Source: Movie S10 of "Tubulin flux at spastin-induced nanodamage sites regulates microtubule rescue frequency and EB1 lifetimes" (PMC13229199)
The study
The authors use purified proteins and TIRF microscopy to study how spastin, which pulls tubulin subunits out of microtubules, affects the lattice, and what part tubulin's GTP hydrolysis plays in the binding of end-binding protein EB1.

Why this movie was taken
It belongs to a set comparing wild-type tubulin with GTP-hydrolysis mutants. GMPCPP-stabilised, HiLyte647-labelled microtubules were immobilised and treated with spastin and ATP, with damage limited so that severing was very rare. The enzyme was then removed, and EB1-GFP (100 nM) was perfused with recombinant α1A/βIII tubulin, here the E254A mutant, which is inactive in GTP hydrolysis (1.2 µM in the matching figure; not stated for the movie). Left panel: microtubules. Right panel: EB1-GFP, same field. Arrowheads are added by the authors: cyan ("Growth") refers to microtubule ends, magenta ("Repair") to positions along microtubules. Printed clock 0.0 to 79.8 s; about 0.2 s per distinct frame, estimated from the frame count. Scale bar 5 µm.

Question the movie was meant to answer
Does EB1 signal appear on these microtubules, where and when, and how does it change over time?

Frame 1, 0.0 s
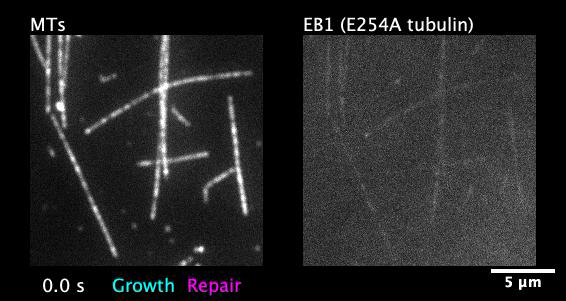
Stabilised microtubules carrying invisible or near-invisible spastin damage are about to meet fresh tubulin, with EB1 reporting where its preferred lattice forms. A microtubule is a hollow tube of αβ-tubulin dimers. It grows at its ends by adding GTP-tubulin, and hydrolysis after incorporation normally changes the lattice, so EB1 is concentrated near growing ends. Here the seeds hold GMPCPP, a slowly hydrolysed GTP analogue that keeps them from depolymerising. Spastin used ATP to extract dimers, leaving gaps that soluble tubulin could refill. Because E254A tubulin cannot hydrolyse GTP, any lattice it builds should stay GTP-bound, so the test is whether EB1 needs hydrolysis to bind new tubulin, at ends or at repair sites along the shaft.

At 0.0 s the microtubules are mostly long and continuous, as expected if severing was rare; their mottling probably reflects uneven labelling, and gaps of a few dimers would be unresolvable. EB1 traces the same filaments only faintly above the background of free EB1-GFP, fitting weak binding to the GMPCPP lattice. A slightly brighter spot sits near one end of the long curved microtubule, but a single noisy frame cannot show whether it is growth. No strong end or shaft accumulation is evident, and no site is marked yet.

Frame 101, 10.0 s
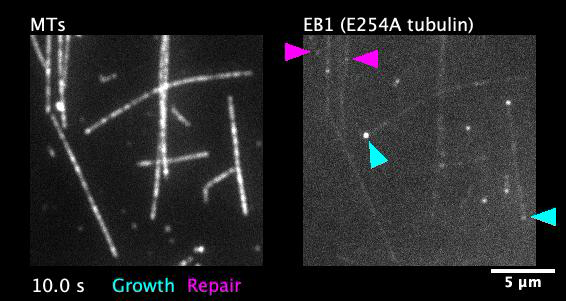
Tubulin that cannot hydrolyse GTP is probably now adding to the microtubule ends, and EB1 is gathering there. The weak spot left open at 0.0 s, at one end of the long curved microtubule, now looks like the start of this: EB1 rises steeply there from about 3 s and is strongest at 10.0 s, without clearly advancing. A rising signal at a fixed place fits a growing number of EB1 sites on a new cap still shorter than the optical resolution. The seed picture is one still repeated through the movie, so it cannot show lengthening, and the added tubulin is probably unlabelled, so EB1 is the only report of it.

Weaker EB1 spots appear at other ends, including both ends of the rightmost long microtubule and the tips of the bent seed and two short ones. Along the shafts, the two marked repair sites are barely above the noise. An unmarked spot is clearer, where the far-left oblique microtubule meets a vertical one, but it flickers, so repair remains tentative. The bright end nevertheless suggests that EB1 can accumulate without hydrolysis by the incoming tubulin.

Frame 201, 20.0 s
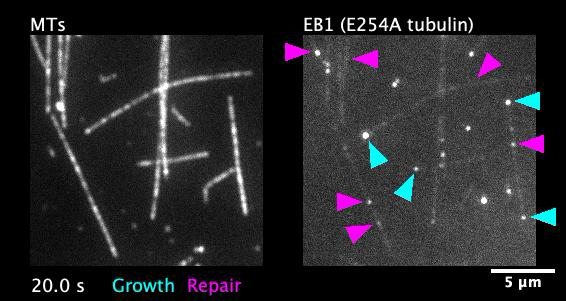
Tubulin is probably now refilling spastin-made gaps along the shafts as well as adding to ends, and EB1 marks both. The repair site on the far-left microtubule, barely above noise at 10.0 s, brightens in place until it is unmistakable. Another on the rightmost microtubule emerges near 16 s, still flickering at 20.0 s, and an unmarked site on the vertical microtubule, just above the short crossing one, is brighter still. These staggered onsets fit gaps that differ in size or capture tubulin at different moments. Other sites are less secure: on the long diagonal microtubule and at the marked site on the curved one, EB1 flickers within about a second and never builds up. A few new dimers could do this, but so could an open gap, because in other work EB1 binds quickly to exposed protofilament edges (PMC10883673).

Ends still carry the strongest signal. EB1 strengthens at the upper end of the rightmost microtubule, the free tip of the bent one, the tips of two short seeds and, later, the left end of the short crossing one, without resolvable elongation. One new bright spot near the edge of the field has no seed in the microtubule image, but it sits at the tip of a short filament that EB1 faintly outlines, so it is probably another microtubule end.

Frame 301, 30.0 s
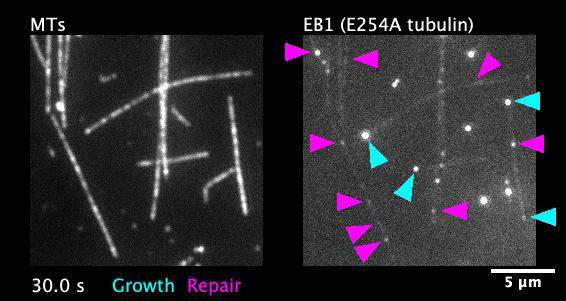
E254A tubulin is probably still accumulating at the seed ends, while repair sites along the shafts fill at different rates. EB1 strengthens at the end of the long curved microtubule, the left end of the short crossing one and the free tip of the bent one, without visible elongation. This fits a GTP-like cap gaining EB1 sites without maturing out of the preferred state, though ongoing addition could also mask loss. EB1 at the lower end of the rightmost microtubule fluctuates strongly and happens to be low at 30.0 s.

On the shafts, EB1 builds at two new places low on the long vertical microtubule: an unmarked site just below the short crossing one, which becomes the brighter, and the marked site nearer the end. The rightmost site is now lit steadily, and the far-left site stays bright, suggesting larger or more complete repairs. On the diagonal microtubule EB1 only flickers, for about half a second at a time. Other work measured a stay of about 83 s for the related EB3 on E254A lattice (PMC7018511), so such brief visits may mark unfilled gaps or the GMPCPP lattice rather than refilled patches.

Spots between the bent and rightmost microtubules follow a short filament that EB1 faintly outlined early on but that the seed image lacks. They are therefore probably sites on a microtubule, not debris.

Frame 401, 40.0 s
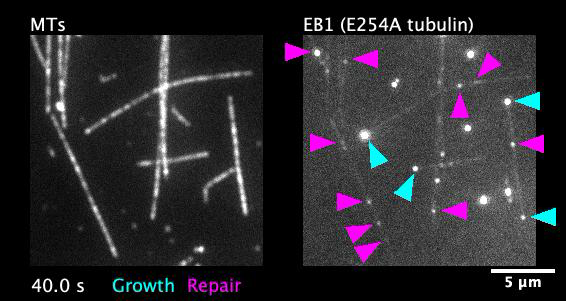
Repair is probably spreading to more places along the shafts, and EB1 returning to the same points argues against purely random landings. On the long curved microtubule, a new site between the crossing and its right end flickers into view from about 34 s and recurs in place, growing brighter towards 40.0 s although EB1 still drops away for moments. A small patch of E254A tubulin that is still filling could behave this way, and so could a gap whose exposed edges EB1 keeps visiting. Both sites on the lower vertical microtubule gain EB1, the unmarked one below the short crossing microtubule most strongly, fitting larger patches. On the diagonal microtubule EB1 flickers at the upper two marked sites, while the lowest shows almost none.

Ends remain the richest EB1 sites. The curved microtubule's left end keeps gaining EB1 without resolvable advance, probably because its cap is still growing below the optical limit. The rightmost microtubule's lower end regains EB1, so its weakness at 30.0 s was probably fluctuation rather than a lasting difference between ends.

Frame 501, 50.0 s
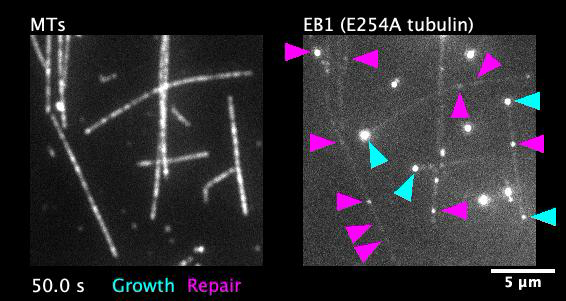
E254A lattice is probably still being added at both ends and repair sites, and what has been added keeps its EB1. The strongest ends are at the limit of the display, yet their glow goes on widening, so their EB1 is still rising. On the lower vertical microtubule the marked site brightens and steadies, and from about 46 s a weak companion begins to flicker just beyond the unmarked site below the short crossing one. Just above that crossing, another unmarked site strengthens and broadens. The far-left repair site has stayed bright since about 20 s.

Steady signal need not mean rapid exchange. In other work EBs leave wild-type growing ends in under a second, but EB3 stayed about 83 s on E254A lattice, as expected if that lattice cannot hydrolyse its GTP (PMC7018511). EB1 may therefore simply remain bound at the steady sites.

Sparser sites behave differently. On the curved microtubule EB1 rises and falls several-fold within a second but is rarely absent for long, fitting a patch of very few sites. The diagonal sites still flicker, and the lowest shows clear visits for the first time, from about 43 s. The curved microtubule's right end has only weak, recurring EB1. The marked ends do not resolvably advance.

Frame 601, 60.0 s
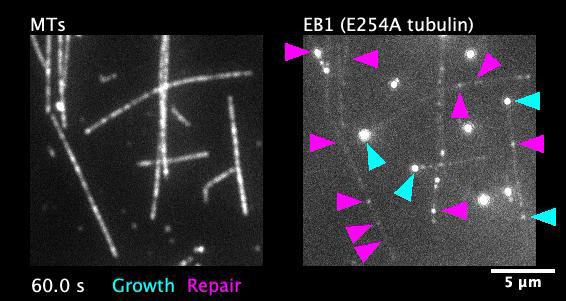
Repair probably advances abruptly on the far-left microtubule. Below its long-lived repair site lie two spots that had flickered weakly for tens of seconds. The nearer one strengthens from about 51 s, and the lower one jumps to a bright, steady level at about 56 s and holds it to 60.0 s. Such a step fits a site passing from brief EB1 visits to a refilled E254A patch that retains EB1. The lower spot lies where the oblique seed meets a vertical one, so tubulin adding to the end of one seed is an alternative to gap repair. Only a longer view can show whether this rise lasts.

Recurrence helps identify other small patches. On the curved microtubule EB1 at the marked site is still unsteady and happens to be faint at 60.0 s. The companion spot on the vertical microtubule, below the short crossing one, is now present most of the time, and a faint site higher on the vertical bundle begins to recur in one place from about 53 s.

The brightest ends go on gaining EB1, most clearly the left end of the short crossing microtubule, without resolvable advance. The rightmost microtubule's lower end holds less EB1 and dims again. EB1 also recurs at the curved one's right end, making that weak end site more credible.

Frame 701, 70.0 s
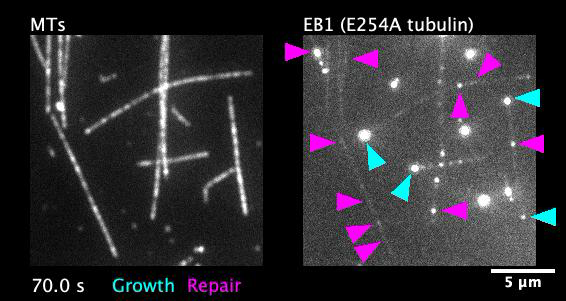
Several repair sites have probably gained enough E254A tubulin to hold EB1 continuously. On the curved microtubule, the site that had been blinking strengthens from about 63 s and then stays lit through 70.0 s. More incorporated dimers would do this, since one EB1 leaving would no longer empty the patch. The rightmost shaft site also stays clear, and the far-left microtubule's lower spot has lasted, supporting new lattice there rather than a brief landing. A further unmarked site appears on the short crossing microtubule, on the right of the vertical one, from about 64 s, so new sites are still opening. Diagonal sites still blink, and the vertical microtubule's lower companion flickers, with EB1 dropping out for fractions of a second near 70.0 s, so these patches are smaller or less certain.

Strong ends keep gaining EB1 without resolvable advance, and the rightmost lower end brightens again from about 61 s. At the tip of the short seed right of the vertical microtubule, the bright EB1 spot jumps by about 0.4 µm at 68.4 s, nearly at right angles to the seed. A loosely held tip swinging would do this, whereas growth would move along the axis.

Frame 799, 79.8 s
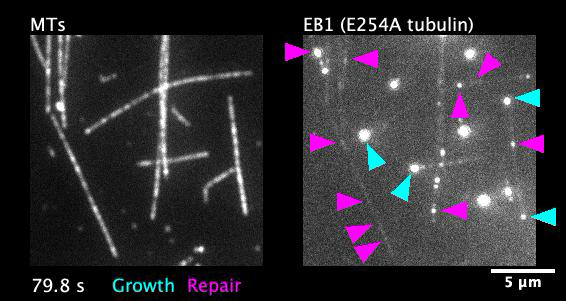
E254A lattice, once made, probably keeps its EB1 sites: over this last interval EB1 is mostly held, with slow gains at a few places. The curved microtubule's marked site, which had only recently stopped blinking, stays lit throughout, so a larger repair patch now looks likelier than chance rebinding. The rightmost microtubule's lower end reaches its brightest level. The lower companion on the vertical microtubule is present most of the time, with fraction-of-a-second gaps. The diagonal sites still blink and remain weakly supported. The tip spot on the short seed flips back to its first position near 70.6 s and again near 73.2 s, then stays displaced, which supports a swinging tip with two preferred positions.

Ends hold EB1 with almost no advance: since 20 s three of the four marked ends have moved outward by no more than about 0.1 µm, close to the limit of measurement. In this movie EB1 discriminates these sites from the GMPCPP shaft, consistent with other work showing strong EB binding to E254A lattice (PMC7018511). Hydrolysis by the incoming tubulin therefore seems unnecessary. The lack of labelled new tubulin still leaves individual repair sites uncertain, and EB1 binding at open gap edges could explain the sites that only blink.

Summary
Tubulin normally joins a microtubule with GTP bound and hydrolyses it after incorporation, and EB1 favours the young lattice. Here, spastin-damaged GMPCPP seeds met E254A tubulin, which cannot hydrolyse GTP. At 0.0 s EB1 only faintly coated the seeds. From about 3 s it gathered at ends, and by 20 s also at discrete shaft sites, probably where new tubulin capped ends and refilled gaps. Shaft sites lit up at different times: far-left and rightmost by about 20 s, lower vertical by 30 s, curved from about 34 s. EB1 at the strongest ends went on rising to the last frames, and shaft sites kept being added or consolidated: the far-left microtubule's lower spot, weak since about 5 s, stepped up at about 56 s, and the curved site became continuous after 63 s. At 79.8 s all four marked ends and about four of ten marked repair sites were clearly lit. Steady sites may keep the same EB1 molecules for long periods, since EB3 stays about 83 s on E254A lattice (PMC7018511). Exchange was not measured here.

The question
The movie answers it largely. EB1 does appear, strongly at ends and more weakly at shaft sites, and shows no general loss by 79.8 s. Comparing 0.0 with 20.0 s shows onset, 40.0 s shows spread, and 60.0 and 79.8 s show persistence at strong sites and blinking at weak ones. In the matching wild-type movie EB1 shows only one to six spots at a time, mostly for a second or two and at longest about 14 s, whereas here the spots rise from about 5 to about 60 and some twenty places stay lit for over 30 s. Blocking hydrolysis therefore probably prolongs and strengthens EB1 binding, though this compares one field each. Individual repair events are less secure: new tubulin is not visible, the seed image is a single still, and several diagonal sites only flicker. Some bright spots without a seed in that image lie on short filaments that EB1 itself outlines, so they are probably microtubule sites too.

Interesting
The two ends of one microtubule differ. On the curved microtubule one end becomes very bright while the other stays weak; on the rightmost one the upper end brightens much more than the lower, which catches up only late. Plus ends may add E254A tubulin faster than minus ends. I am fairly confident of the difference, but not of its cause. Polarity-marked seeds would test it.

EB1 rises at ends with almost no elongation. Between 20 and 79.8 s the curved, upper rightmost and short crossing ends may move outward by up to about 0.1 µm. This could be very slow growth or filling of a ragged tip. My confidence is low; fiducials and labelled tubulin would help.

Shaft sites fall into two kinds, steady ones and ones lit for about half a second at a time, as on the diagonal microtubule. Steady sites may be refilled E254A patches, and blinking ones open gaps, because EB1 binds quickly to exposed protofilament edges (PMC10883673). The curved and far-left sites changed from blinking to steady, as if a gap had filled. I am confident of the kinetics, less of the cause. Labelled repair tubulin, and EB1 on damaged seeds without free tubulin, would test it.

